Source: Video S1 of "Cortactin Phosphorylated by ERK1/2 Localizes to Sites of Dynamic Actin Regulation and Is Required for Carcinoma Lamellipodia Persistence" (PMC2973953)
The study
The authors ask what phosphorylation of the actin-binding protein cortactin at serines 405 and 418 does in tumour cells, using phospho-specific antibodies, cortactin knockdown and re-expression of normal or mutant cortactin, and live imaging of the cell edge.

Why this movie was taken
It is the control for the live-imaging series. MTLn3 rat mammary adenocarcinoma cells with their own cortactin (no siRNA, no GFP-cortactin) express mCherry-beta-actin (red, reports actin). They were plated on fibronectin-coated glass, serum-starved for 3 h, then given 100 ng/ml EGF; imaging began immediately after EGF addition. Single panel, swept-field fluorescence microscopy. The methods state one image every 5 s for 15 min (181 frames); this file has 91 frames, so its frame interval and the time span it covers are unsure. No clock or scale bar is visible in the frames supplied.

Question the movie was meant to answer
How do the cell edge and the actin signal behave over time after EGF is added to control cells?

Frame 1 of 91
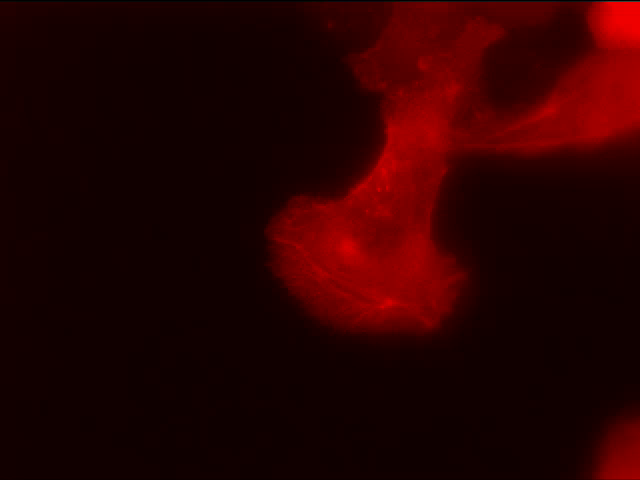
This carcinoma cell crawls by polymerising actin against its front membrane, and the experiment asks how EGF drives that edge when cortactin is the cell's own. In other work on MTLn3 cells, EGF receptor signalling activates cofilin, which makes new barbed ends, and Rac and WAVE/N-WASP, which turn on Arp2/3 to build branched actin; a lamellipodium typically spreads within minutes. Cortactin binds Arp2/3 and filaments and stabilises branches, and ERK, also downstream of the receptor, can phosphorylate it at serines 405 and 418. This movie sets the normal response; it cannot show phosphorylation itself.

At the start the cell is already polarised, with a broad fan facing open fibronectin and a narrower body reaching back to neighbouring cells. mCherry-actin, which reports monomers as well as filaments, fills the cytoplasm diffusely. Its clearest filament structure is a bundle running across the fan, roughly parallel to the front and some way behind it, probably a contractile arc marking the back of a thin lamella. The outer margin has no continuous bright actin rim, so strong EGF-driven assembly is not yet evident, as expected just after starvation. The small puncta in the body could be vesicle-associated actin or adhesion-related structures. One frame cannot show whether the edge is moving.

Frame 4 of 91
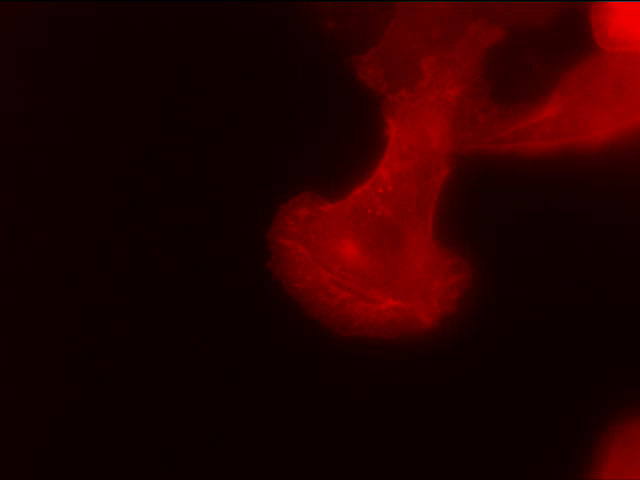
The cell has begun a small response: parts of its margin fill out slightly while the actin bundle across the fan stays almost in place. The side lobe nearest the neighbouring cell changes from a pointed corner to a rounder edge, and the opposite shoulder bulges a little. The front also gains a thin strip while the neighbouring cells stay exactly in place, so the fan's footprint grows by about 5% through real edge movement. This would fit early Arp2/3-driven assembly pushing out membrane between existing anchor points, though ordinary edge fluctuation could do the same so soon after EGF.

Short mCherry-actin streaks between the bundle and the front stand out more by the latest frame, possibly new filament clusters or small ruffles, but the focus may also have sharpened, so brightness alone does not show more polymer. The bundle's persistence suggests that the contractile network behind the lamella has not yet been remodelled. There is still no continuous actin rim at the front.

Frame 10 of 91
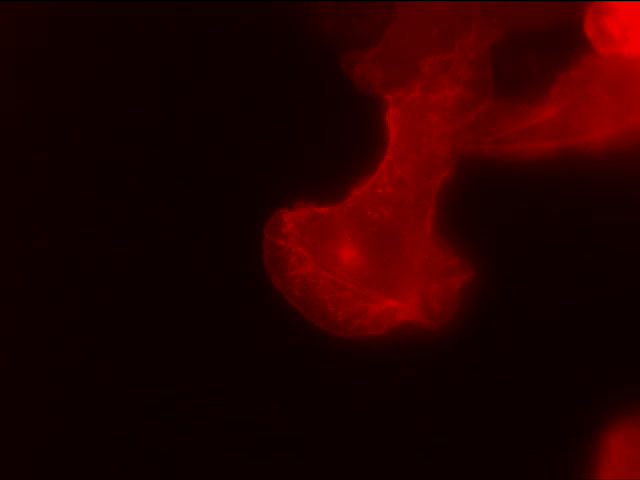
The cell now organises its front into a smoother, thin protrusive edge. The ragged margin on the open side of the fan becomes a continuous arc, advances slightly, and gains a fine mCherry-actin rim that was missing before. Branched assembly along the membrane, probably Arp2/3-driven and supported by endogenous cortactin, would join separate small bulges into one front in this way. Sharper focus may exaggerate the rim, but not the change in outline.

The response is uneven. The shoulder that bulged earlier has drawn back and flattened, while actin clusters gather just inside it, consistent with poorly anchored membrane folding into ruffles. Between the main front and the side lobe the margin dents inward, where the transverse bundle converges on a bright actin focus; local contraction could explain this, though tension itself is not visible. The side lobe again comes to a point, so its earlier rounding was not sustained. The bundle persists, so the edge is being remodelled ahead of a largely intact contractile arc.

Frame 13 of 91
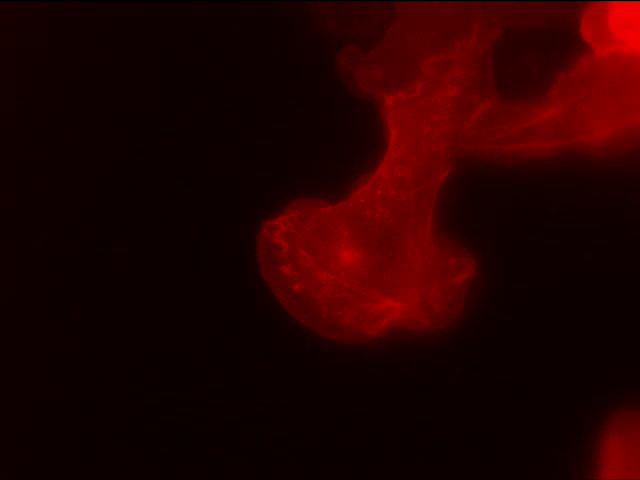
The cell now protrudes on several sides at once, a broader and more convincing response than the earlier local bulges. The main front pushes further onto the fibronectin as a smooth, thin band, while the central actin focus stays put, so this is real edge advance. On the shoulder, a thin sheet grows out past the old actin-lined margin, reversing the retraction I noted there, and the side lobe broadens and blunts. A neighbouring cell also extends a rounded lobe, which fits EGF reaching all the cells in the bath.

Just behind the advancing band, the loose actin meshwork condenses into bright, curled clusters. These are probably dorsal ruffles or folded older lamellipodium, left behind as new branched network assembles at the membrane. The new band looks dim and its rim less distinct, probably because the sheet is thin.

The bundle's outer end, which reached the front margin, is no longer traceable there, while its inner part persists. Local disassembly, detachment or masking by the folds could explain this.

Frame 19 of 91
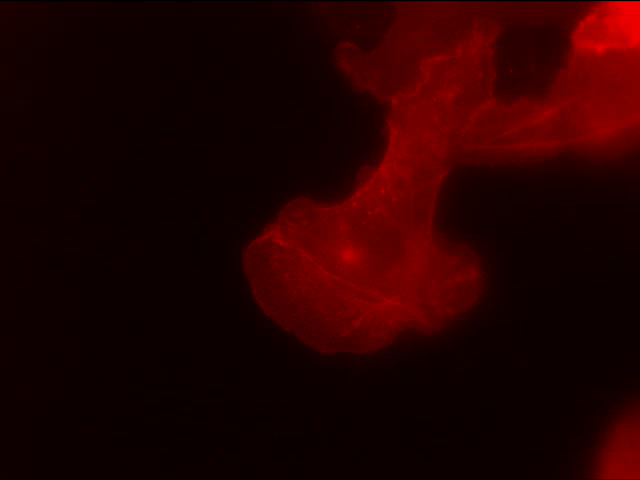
The cell now turns its early, folded response into one broad, flat lamellipodium. The main front keeps advancing steadily onto the fibronectin while the central actin focus stays put. The curled mCherry-actin clusters behind it fade largely where they are, with only slight inward drift, leaving a fine, more even meshwork. This suggests that the ruffles flatten or disassemble; cofilin could be recycling their actin to the front, though the movie cannot trace subunits.

The transverse bundle can again be followed to the margin, at the notch between front and shoulder. Masking by folds therefore now seems likelier than lasting loss of its outer end, although it may have reformed. With the bundle nearly stationary, the growing sheet ahead of it is mainly new protrusion.

The side lobe also spreads outward, the shoulder rounds into its own small lobe, and a bleb-like or lamellar bulge appears along the body's concave edge. The notches between these lobes persist, probably where bundles restrain the membrane. The rim stays faint, so protrusion does not require a conspicuously bright actin band here.

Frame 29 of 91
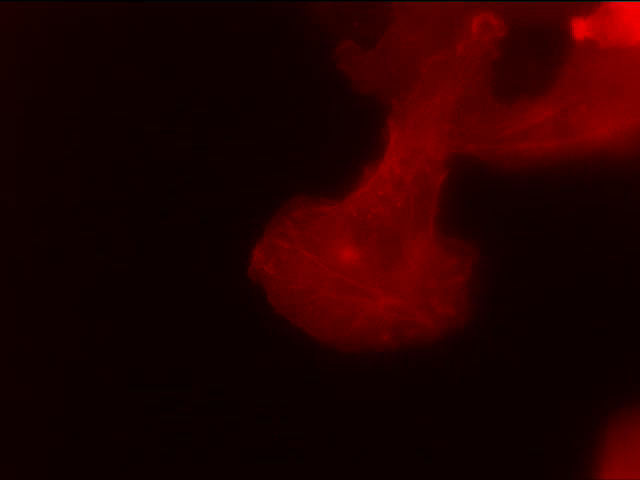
The cell now shifts from pushing its main front forward to joining its separate lobes into one sheet. The notch between front and side lobe fills first, then the margin between front and shoulder evens out, leaving a nearly continuous outline. I suggested bundles held these notches in place; any such restraint was evidently temporary. New branched assembly probably fills the gaps, while the transverse bundle thins and its outer end breaks into short streaks, consistent with weakening contractile anchorage, although slight defocus also dims it.

Advance onto open fibronectin has meanwhile stalled. The far flank of the front draws back while the central actin focus stays put, and small mCherry-actin clusters gather at the corner where the bundle met the margin. Poorly adhered membrane is probably folding back into ruffles there. The side lobe's outer edge also withdraws slightly. A neighbouring cell's tip curls into an actin-rich ring, either a circular ruffle or a folded edge.

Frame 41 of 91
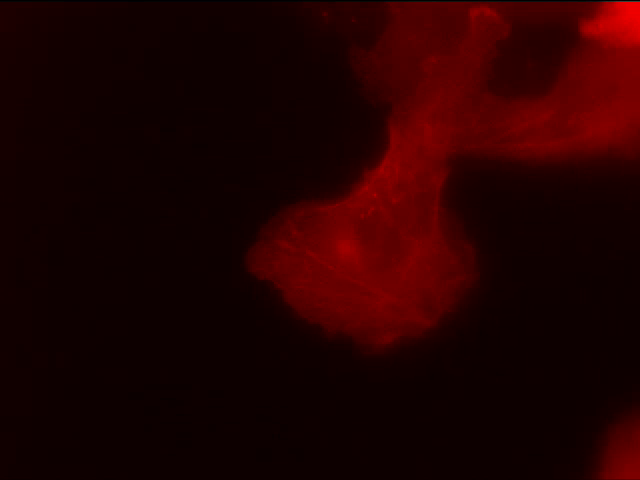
The cell now redistributes its protrusion: the main front retracts on both flanks while the edges toward the body keep spreading. The front's smooth arc turns scalloped and narrows to a blunt, actin-rich tip that hardly withdraws, while the central focus stays nearly put. Uneven loss suggests that adhesions hold some points as the sheet between them pulls back, through less assembly, more contraction or both; adhesions are not labelled. This fits the subsiding of an early EGF response, although ordinary cycling would look similar: in other work, migrating MTLn3 cells switch between protrusion and retraction about ten times in 30 min (PMC3850953).

At the corner by the bundle, the ruffle clusters clear first, then a thin rounded lobe pushes out, and its notch with the shoulder fills later. Local assembly has thus resumed where membrane had folded. The side lobe also rounds and spreads along the body, as a dim sheet beyond the cable lining the concave edge there.

The transverse bundle remains traceable almost to this corner, but its outermost stretch stands out only about half as clearly as before, while much of the rest holds. Its outer end is therefore probably thinning, as I suggested, rather than just leaving focus. One neighbour's lobe retracts, and another's actin ring opens into a curved rim, making a folded edge likelier than a closed circular ruffle.

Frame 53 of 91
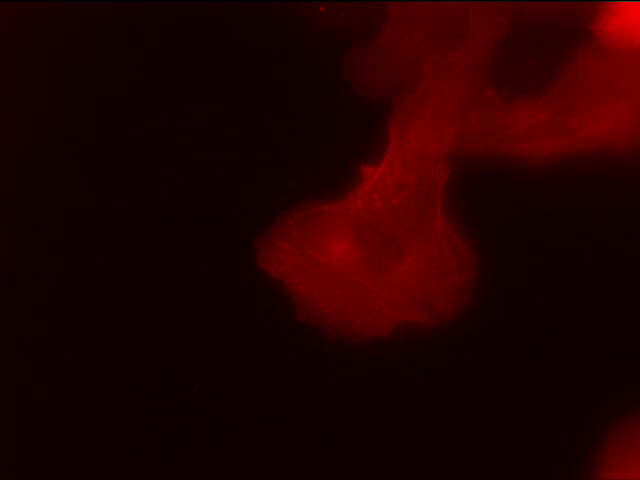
The cell now gives up more of its main front, while protrusion persists in small patches toward the body and side lobe. The front's tip, which I thought adhesions might be holding, withdraws and blunts as its actin-rich point fades, so any such anchor was temporary. The lobe at the bundle's corner also draws back, and a notch reopens between the front and the side lobe, whose lower margin fills out. Assembly has probably fallen below contraction and retrograde flow at the front, but remains active elsewhere.

On the body's concave edge, a small mCherry-actin-containing knob grows and becomes angular. Its slow growth and persistence favour a local lamellipodial protrusion over a simple bleb.

The inner part of the transverse bundle keeps its place and most of its contrast, but its outer end near the corner fades further, leaving separate short streaks there. The bundle thus loses its outer end as the corner retracts, perhaps through local disassembly or detachment, while the rest of the contractile arc holds. One neighbour's curved rim disappears while another's rounded lobe spreads again, so neighbouring edges do not retract in unison.

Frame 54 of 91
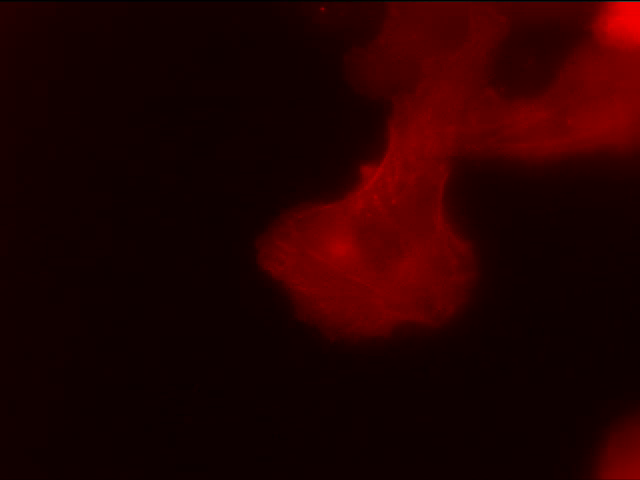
The cell does not visibly change its outline in this single interval. The front, its notch with the side lobe and the small knob on the body's concave edge all keep essentially the same shape, so the retraction I described is slow compared with one frame and does not proceed by sudden collapse.

The actin structures do not change either. This cell, its neighbours and the empty background all brighten by about 7% at once, which is a change of display or illumination, not new polymer. Allowing for it, the transverse bundle, the streaks at its corner and the puncta and streaks in the body keep their places with little change in contrast. The contractile arc has therefore persisted while the sheet ahead of it pulled back.

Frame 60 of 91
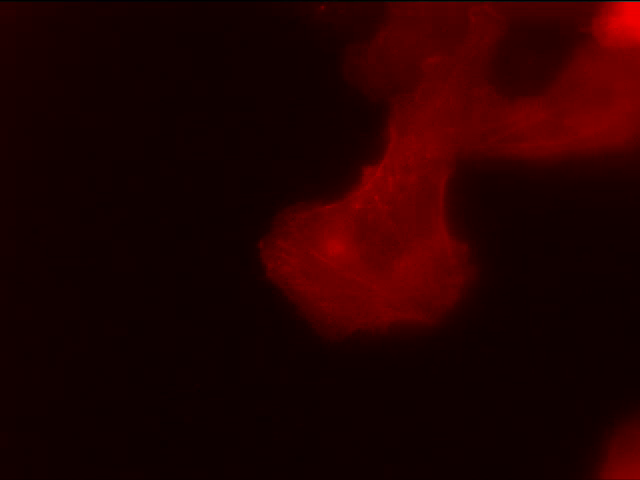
The cell now trims the corners of its front while filling a nearby recess, so its outline is reshaped with no sustained overall advance. The concave margin between the bundle's corner and the front straightens, probably through renewed local assembly. The front's other side, next to the side lobe, draws back, so the notch there becomes shallower through retraction of one bank rather than filling. The side lobe's flank toward the body also withdraws, leaving a small point that may be transiently held by an adhesion.

At the bundle's corner the edge recedes only slightly, while mCherry-actin puncta gather along the margin just ahead of the short streaks. These could be folded membrane or filaments gathered at adhesion sites. The knob on the body persists as an angular sheet, further favouring a lamellipodial origin. A short actin-rich arc appears in the overlapping neighbour, perhaps a ruffle, although one image cannot rule out a fold. The inner part of the transverse bundle keeps its position and contrast, so this reshaping goes on ahead of a stable arc.

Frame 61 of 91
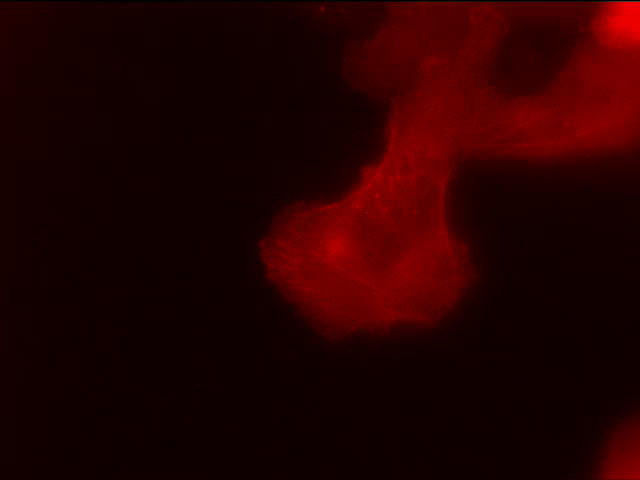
The cell does not measurably move its edge in this single interval. The front, side lobe and knob keep their outlines, so reshaping remains slow compared with one frame. The shared brightening of the whole picture, background included, is a display or illumination step and says nothing about polymer.

The cell at rest shows how the body's margins are built. Continuous mCherry-actin cables line both concave edges, as they already did in earlier frames. One passes along the base of the knob, and the other continues into the side lobe, inside its outer margin. Both protrusions therefore extend beyond these cables, which further favours thin lamellipodial sheets built outside the cell's contractile border. In other adherent cells, such inward-curved cables contain myosin II and span between adhesions. Here they probably hold the body narrow while assembly continues locally beyond them, but neither myosin nor tension is visible.

The transverse bundle and the streaks at its corner stay in place.

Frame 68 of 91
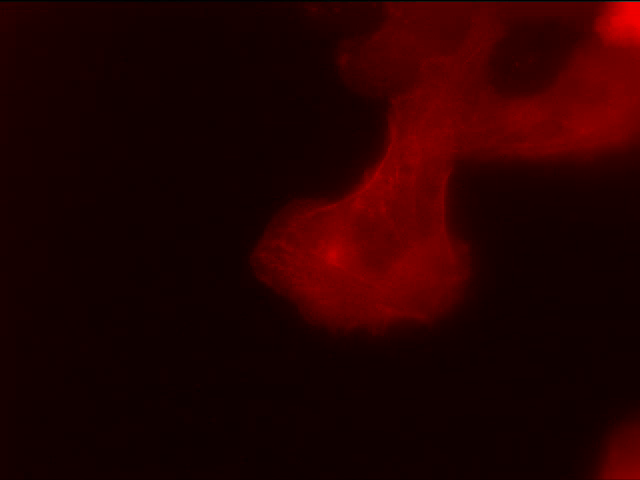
The cell now switches protrusion back to the bundle's corner and the shoulder. A thin, rounded sheet spreads past the ragged margin there, then its outer part keeps advancing into a blunt point. The short mCherry-actin streaks that almost reached the edge now lie behind it, so new membrane has grown ahead of them, probably on freshly branched Arp2/3 network. The sheet is dim and lacks a strong rim, like the earlier advancing front.

This gain is paid back elsewhere. The pointed corner of the main front nearest the bundle's corner withdraws by about as much as the bundle's corner advances, and the margin between them becomes concave again, so the straightening I noted at frame 60 was temporary and the cell's footprint hardly changes. On the body, the knob shrinks almost back to the actin cable, which stays in place. That fits a short-lived sheet built outside a stable, probably contractile border.

The upper neighbour's rounded lobe also extends slightly. Cells with normal cortactin can thus still restart protrusion locally after the broad front has retracted.

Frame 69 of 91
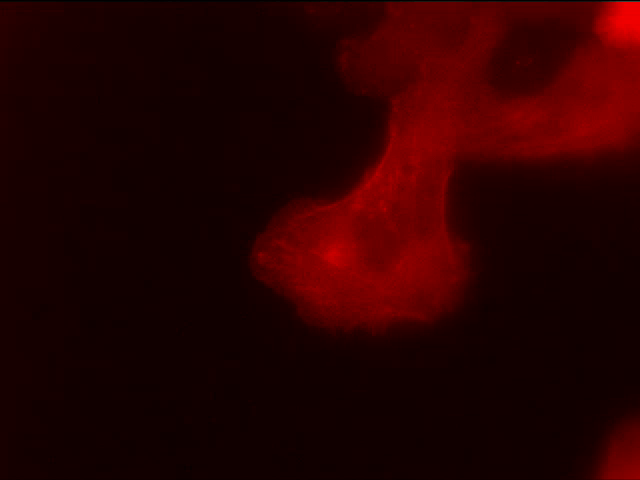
The cell does not measurably move its edge in this single interval. The fan, side lobe and small knob keep their outlines, so the local protrusion I described last time is also slow compared with one frame.

One actin structure does change: a bright mCherry-actin punctum appears at the bundle's corner, just behind the new blunt tip. It stands out beyond the brightening shared by all cells and background in this step, which comes from display or illumination. It could be a small ruffle folding back at the tip, or actin gathering at a new adhesion; neither membrane nor adhesions are labelled.

The transverse bundle, faint by now, keeps its place and contrast. The dark oval in the body is probably the nucleus excluding mCherry-actin, and the central focus lies beside it. That focus may therefore be a perinuclear actin pool, or simply thicker cytoplasm, rather than only a point where bundles converge.

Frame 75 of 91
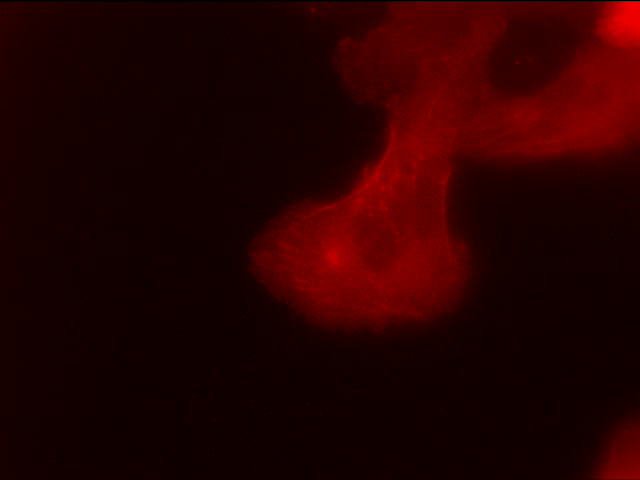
The cell now fills the hollow between the bundle's corner and the main front, while the shoulder on the corner's other side flattens slightly. The corner itself gains only a little ground, and the tip of the front barely moves. Local assembly, probably Arp2/3-driven, is thus again smoothing a concave margin rather than advancing the whole cell. The bright actin punctum at the corner first gains smaller companions, then fades as the sheet broadens, perhaps because a fold or adhesion-linked cluster disperses. The short streaks fanning toward this margin remain behind it, while the transverse bundle becomes hard to follow among them.

On the body, the shrunken knob grows again, with a small mCherry-actin-rich spike outside a cable that keeps its curve, so assembly resumes there on a small scale. The upper neighbour's curled margin opens into a broader, ragged lobe, consistent with a raised ruffle flattening outward.

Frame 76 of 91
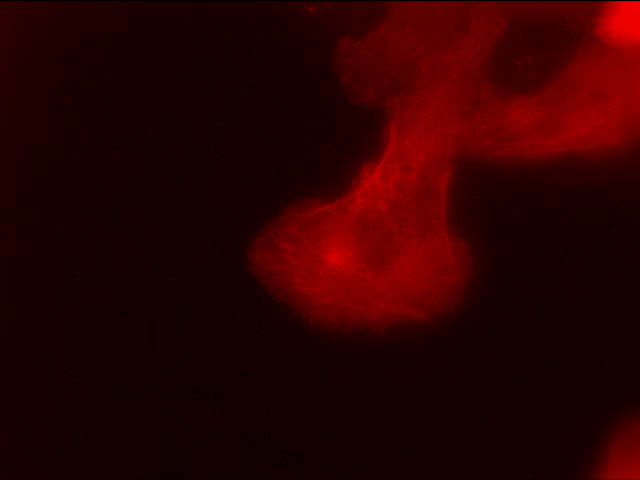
The cell does not measurably move its edge in this single interval: the front, the filled margin beside the bundle's corner and the side lobe keep their outlines, so that smoothing is slow compared with one frame.

The cell's actin pattern also stays the same. The picture brightens by about 12% in this cell, its neighbours and the background together, a display or illumination step rather than polymer. Allowing for that, the streaks in the fan, the cables along both concave sides of the body and the puncta beside the nucleus keep their sharpness and places. These structures are therefore stable from one frame to the next, and this step cannot tell how high each lies in the cell.

On the body, the knob looks more like a small continuous sheet than a separate spike; the spike I noted at frame 75 may be a rib or fold within it, though rapid filling beside it is possible.

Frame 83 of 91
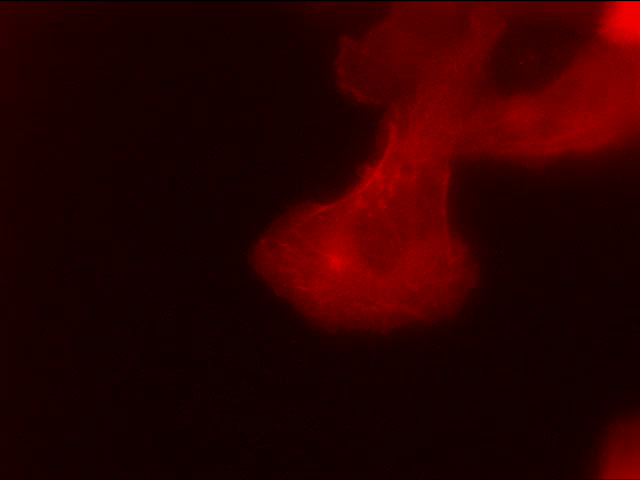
The cell now shifts its modest protrusion to the side lobe, while the bundle's corner and shoulder mostly hold their ground. The lobe's outer margin spreads a little further beyond the cable inside it, mainly in the later part of the interval, while that cable holds almost still. The dim sheet has no strong mCherry-actin rim, so thin, probably Arp2/3-built lamellipodium outside a stable contractile border fits best. The main front gains almost nothing, but its small projections even out into a smoother arc. This late activity is local, without renewed spreading of the whole fan.

The knob on the body rounds up briefly, then shrinks to small bumps along the cable, so its sheet is still short-lived.

The transverse bundle can no longer be followed as one clear line; several short, roughly parallel mCherry-actin streaks lie across the fan where it ran. It may have split or been replaced by newer filaments, which the movie cannot distinguish. The upper neighbour's broad lobe becomes more angular, with an actin-rich margin, perhaps from renewed folding.

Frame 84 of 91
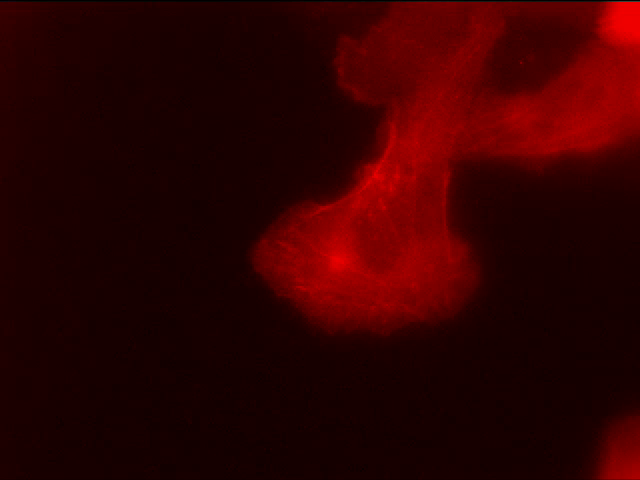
The cell does not measurably move its edge in this single interval: the front, the side lobe and the bumps on the body's concave edge keep their outlines. The side lobe's late spreading is therefore slow compared with one frame, like the earlier protrusions.

mCherry-actin looks about 15% brighter across this cell and its neighbours at once, and the empty background brightens with them. So sudden and shared a rise comes from display or illumination, not from new polymer, and no actin structure sharpens or softens with it. The cable beside the side lobe can be followed inside the lobe as before, supporting my view that the lobe is a thin sheet extending beyond a persistent, probably contractile border.

A faint filament reaches toward the central focus from the side of the bundle's corner. The focus may therefore be partly a site where bundles converge, not only thick perinuclear cytoplasm, as I leaned toward at frame 69.

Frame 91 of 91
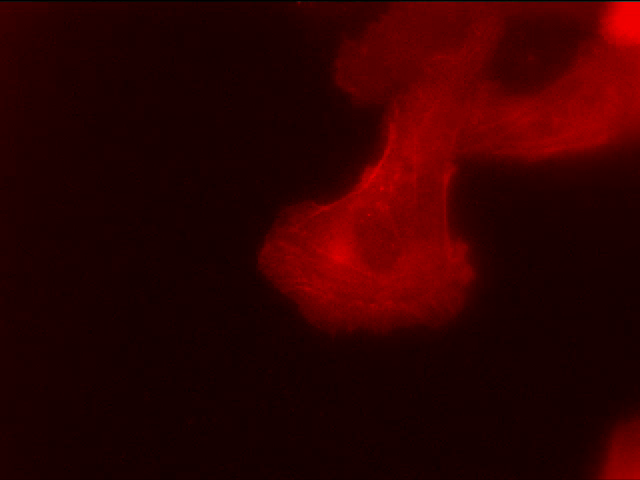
The cell ends by folding back the side-lobe sheet it had just spread, so this late protrusion was also short-lived. The lobe's smooth margin becomes notched, then scalloped with small mCherry-actin-rich bumps, and draws back slightly while the cable inside it holds its position. Poorly anchored lamellipodium is probably ruffling as assembly no longer outpaces retrograde flow and contraction; sharper focus may exaggerate the bumps, but not the new notches.

The bundle's corner also withdraws a little while the shoulder beside it fills out, and the main front stays nearly still. A small point appears at the far end of the side-lobe cable, near the neighbour, perhaps a new ruffle. The central focus dims and broadens, but focus could explain that.

Overall, this control cell spreads broadly early after EGF, then shifts to local, transient protrusion and retraction around persistent actin cables. One cell cannot show how much of this depends on EGF or cortactin phosphorylation.

